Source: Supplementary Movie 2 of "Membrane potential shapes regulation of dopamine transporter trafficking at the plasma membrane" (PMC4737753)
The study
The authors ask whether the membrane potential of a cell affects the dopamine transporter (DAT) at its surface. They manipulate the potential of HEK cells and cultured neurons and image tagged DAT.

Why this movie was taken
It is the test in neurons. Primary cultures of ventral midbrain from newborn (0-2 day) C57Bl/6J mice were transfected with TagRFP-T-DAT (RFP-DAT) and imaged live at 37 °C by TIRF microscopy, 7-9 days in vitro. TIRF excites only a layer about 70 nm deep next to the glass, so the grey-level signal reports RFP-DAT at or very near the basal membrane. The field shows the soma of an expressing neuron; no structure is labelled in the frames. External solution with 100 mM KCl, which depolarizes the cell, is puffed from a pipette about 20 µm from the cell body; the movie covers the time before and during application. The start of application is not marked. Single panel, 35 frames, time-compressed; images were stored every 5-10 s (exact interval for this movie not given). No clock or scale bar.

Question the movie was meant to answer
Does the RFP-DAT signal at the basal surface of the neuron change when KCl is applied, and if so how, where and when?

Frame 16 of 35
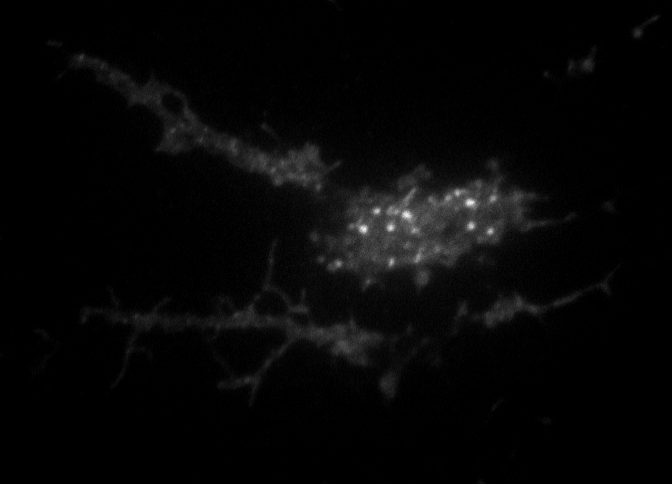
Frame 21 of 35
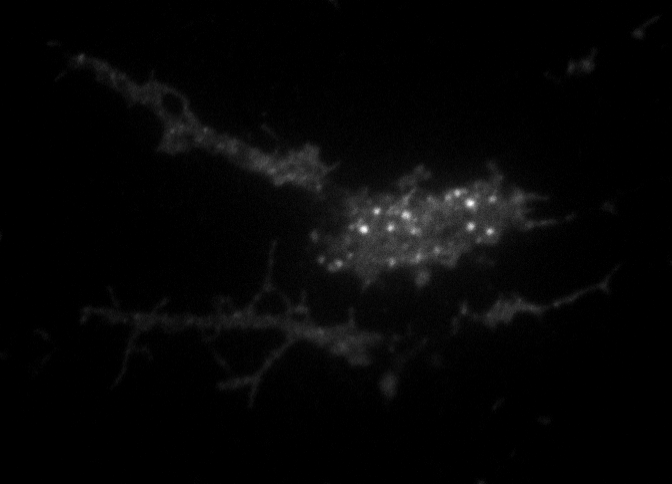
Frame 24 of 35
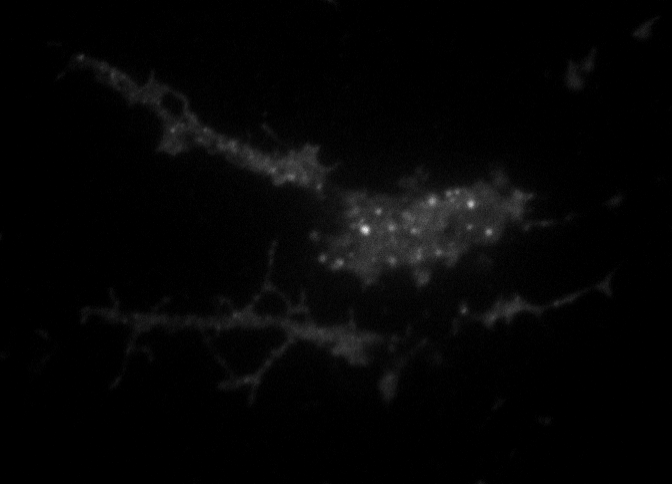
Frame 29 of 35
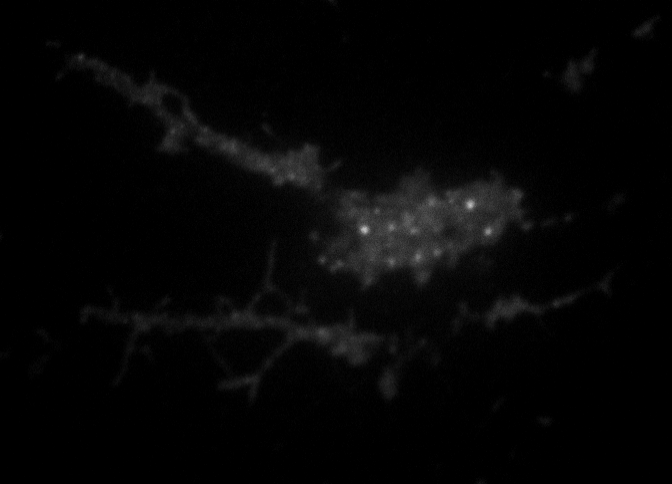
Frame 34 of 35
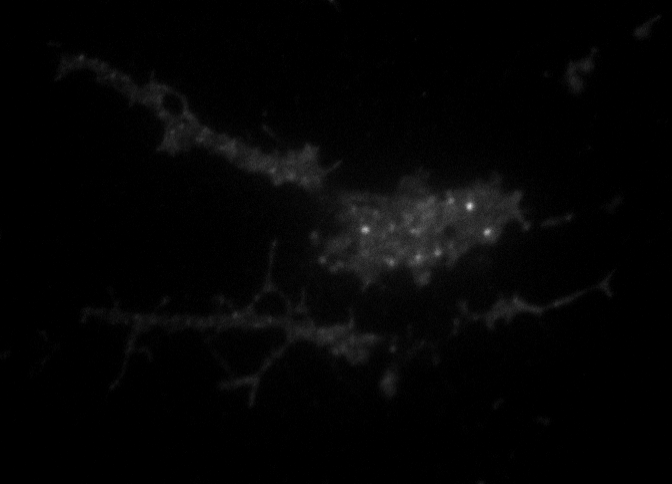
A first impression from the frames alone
Abrupt loss of RFP-DAT signal limited to the soma while the long neurites stay level. Seen: the diffuse signal and many spots under the soma fall within about three frames, then the diffuse pool levels off; the long neurites stay sharp and level. My earlier notes put the soma loss at about 21% and the diffuse loss at about 17%, after a drift under 1% per frame. Bleaching, lamp drift or field-wide defocus should have reached the neurites too. Inference: a brief burst of retrieval when KCl arrives, or a patchy change in the height of the soma membrane. A fast step and plateau suggests a limited pool that can be removed quickly, not a sustained increase in endocytic rate.

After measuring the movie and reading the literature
Transporter signal drops under cell body, graded sideways
In the one neuron filmed, the tagged dopamine transporter signal under the cell body drops by about a fifth within three frames while two long processes stay roughly level, but a third process drops too and the loss deepens across the field, so one cell without a membrane marker cannot show that transporter is removed from the cell body alone.

One neuron, one event. The cause cannot be settled here: there is no membrane marker, no saline puff on this cell and no mark for the pipette.

The drop itself is real. After 21 frames of slow, shared decline, the soma departs at frame 22 and by frame 24 lies about 21% below its own trend, diffuse signal about 17%, spots about 29%. Ten earlier placebo breaks show nothing similar. The two left neurites stay roughly level and sharp at that moment, which rules out bleaching, lamp drift and global defocus for the step.

'Limited to the soma' is too strong. Of three processes measured, two hold and the right-hand one drops, in 7 of its 9 tiles. Loss deepens from left to right. Position predicts held-out blocks better than compartment does, and the remaining soma effect is -0.04 to -0.08 log units with intervals that include zero. Evidence also runs the other way: where soma and neurites overlap in x, the soma still loses more, and the gradient is weak in the left neurites. A compartment difference is therefore possible, but not shown.

Shape changes in the same frame. Membrane fragments to the right alter their outline and spread at frame 22. Yet spots behave individually: 9 of 19 lose more than half while 7 of 19 keep over 70%, against 0/22 and 1/20 losing half in placebo windows. A uniform lift of the membrane would not do that. I infer a mixture of DAT loss and local geometry.

The 'limited pool' reading is not supported. Spots keep falling to about frame 27, and the soma/neurite ratio partly recovers, in part because the left neurites decline later.

The two other movies do not test this: HEK edges fade gradually, and the Arch neuron changes soma and neurite together.

The source paper already states and plots the somatic fall, from soma-only regions, with a flat vehicle puff (Fig. 7g). Its pipette picture is of another cell (Supp. Fig. 7). Dye uptake after five minutes of KCl supports internalization in neurons, but not at this speed or place (Supp. Fig. 8). The nearest later paper found DAT-pHluorin loss in both soma and axons under field stimulation (PMC10980101), against exclusivity.

What remains new is a caution: in this cell the contrast between soma and neurites is confounded with position and shape.

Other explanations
(a) DAT retrieval as the main cause, uneven because exposure is uneven (about 22%). For: flat vehicle puff in n=4 neurons (Fig. 7g), more intracellular JHC 1-064 puncta after 5 min KCl in n=3 neurons (Supp. Fig. 8), biotinylation loss in HEK. Against here: simultaneous outline change; no vesicle departure resolved.
(b) Mostly lift, tilt or volume change of the soma (about 14%). For: outline change, smooth gradient, partial recovery of the diffuse ratio. Against: 7 of 19 spots largely kept while 9 of 19 lose over half; right fragments spread instead of vanishing. Vehicle puff controls pressure, not KCl-driven shape change.
(c) Truly soma-specific retrieval (about 12%, raised after). For: matched-x contrast, residual soma term of -0.04 to -0.08. Against: both bootstrap intervals include zero; 7/9 right-process tiles drop; DAT-pHluorin falls in soma and axon in PMC10980101.
(d) Bleaching, lamp drift, field-wide defocus or splice for the step (under 2%): left neurites level and sharp. The later frame 28-35 decline reaches all compartments and could be one of these.

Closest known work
PMC4737753 (source; opened): same somatic fall and course; neurites not compared. PMC10980101 (opened passages): nearest independent result; wild-type midbrain neurons show DAT-pHluorin loss in both soma and axons after 20 Hz, 30 s field stimulation, citing the source. Same direction; differs in stimulus and tag, and speaks against soma exclusivity. PMC7565815 (opened passages): 90 mM K+ alters clathrin differently in soma/dendrites and axons; hippocampal EM, not DAT. PMC5902880 (opened passages): high K+ loosens ER-plasma membrane contacts in somas within 30 s. PMC8536653 (opened passages): neuronal swelling with high-K+ spreading depolarization in slices; a lead for the shape rival only. PMC5622129 (opened passages): DAT nanodomains; no KCl soma step found. PMC9943899 (abstract only). What is left as new: only the within-cell soma/neurite contrast and its gradient, in 1 cell.

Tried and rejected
Bleach-only trend. Lateral drift at the step. Field-wide defocus at the step. Saturation (13 pixels at or above 250 in frame 1, none by frame 26). Compartment-only model (held-out R2 0.29 vs 0.47-0.58 for position). General soma spreading as the cause (relative-threshold area 16,273 to 15,685 px). My earlier independent-tile standard errors were too small; block bootstrap replaces them. The scanned source-position model was chosen after the fact and is no longer used. Earlier list of 46 spots included weak and overlapping peaks; replaced by 19 bright spots with placebo windows, two of which read above 1 from neighbours or movement. First registration script failed, rerun in a check.

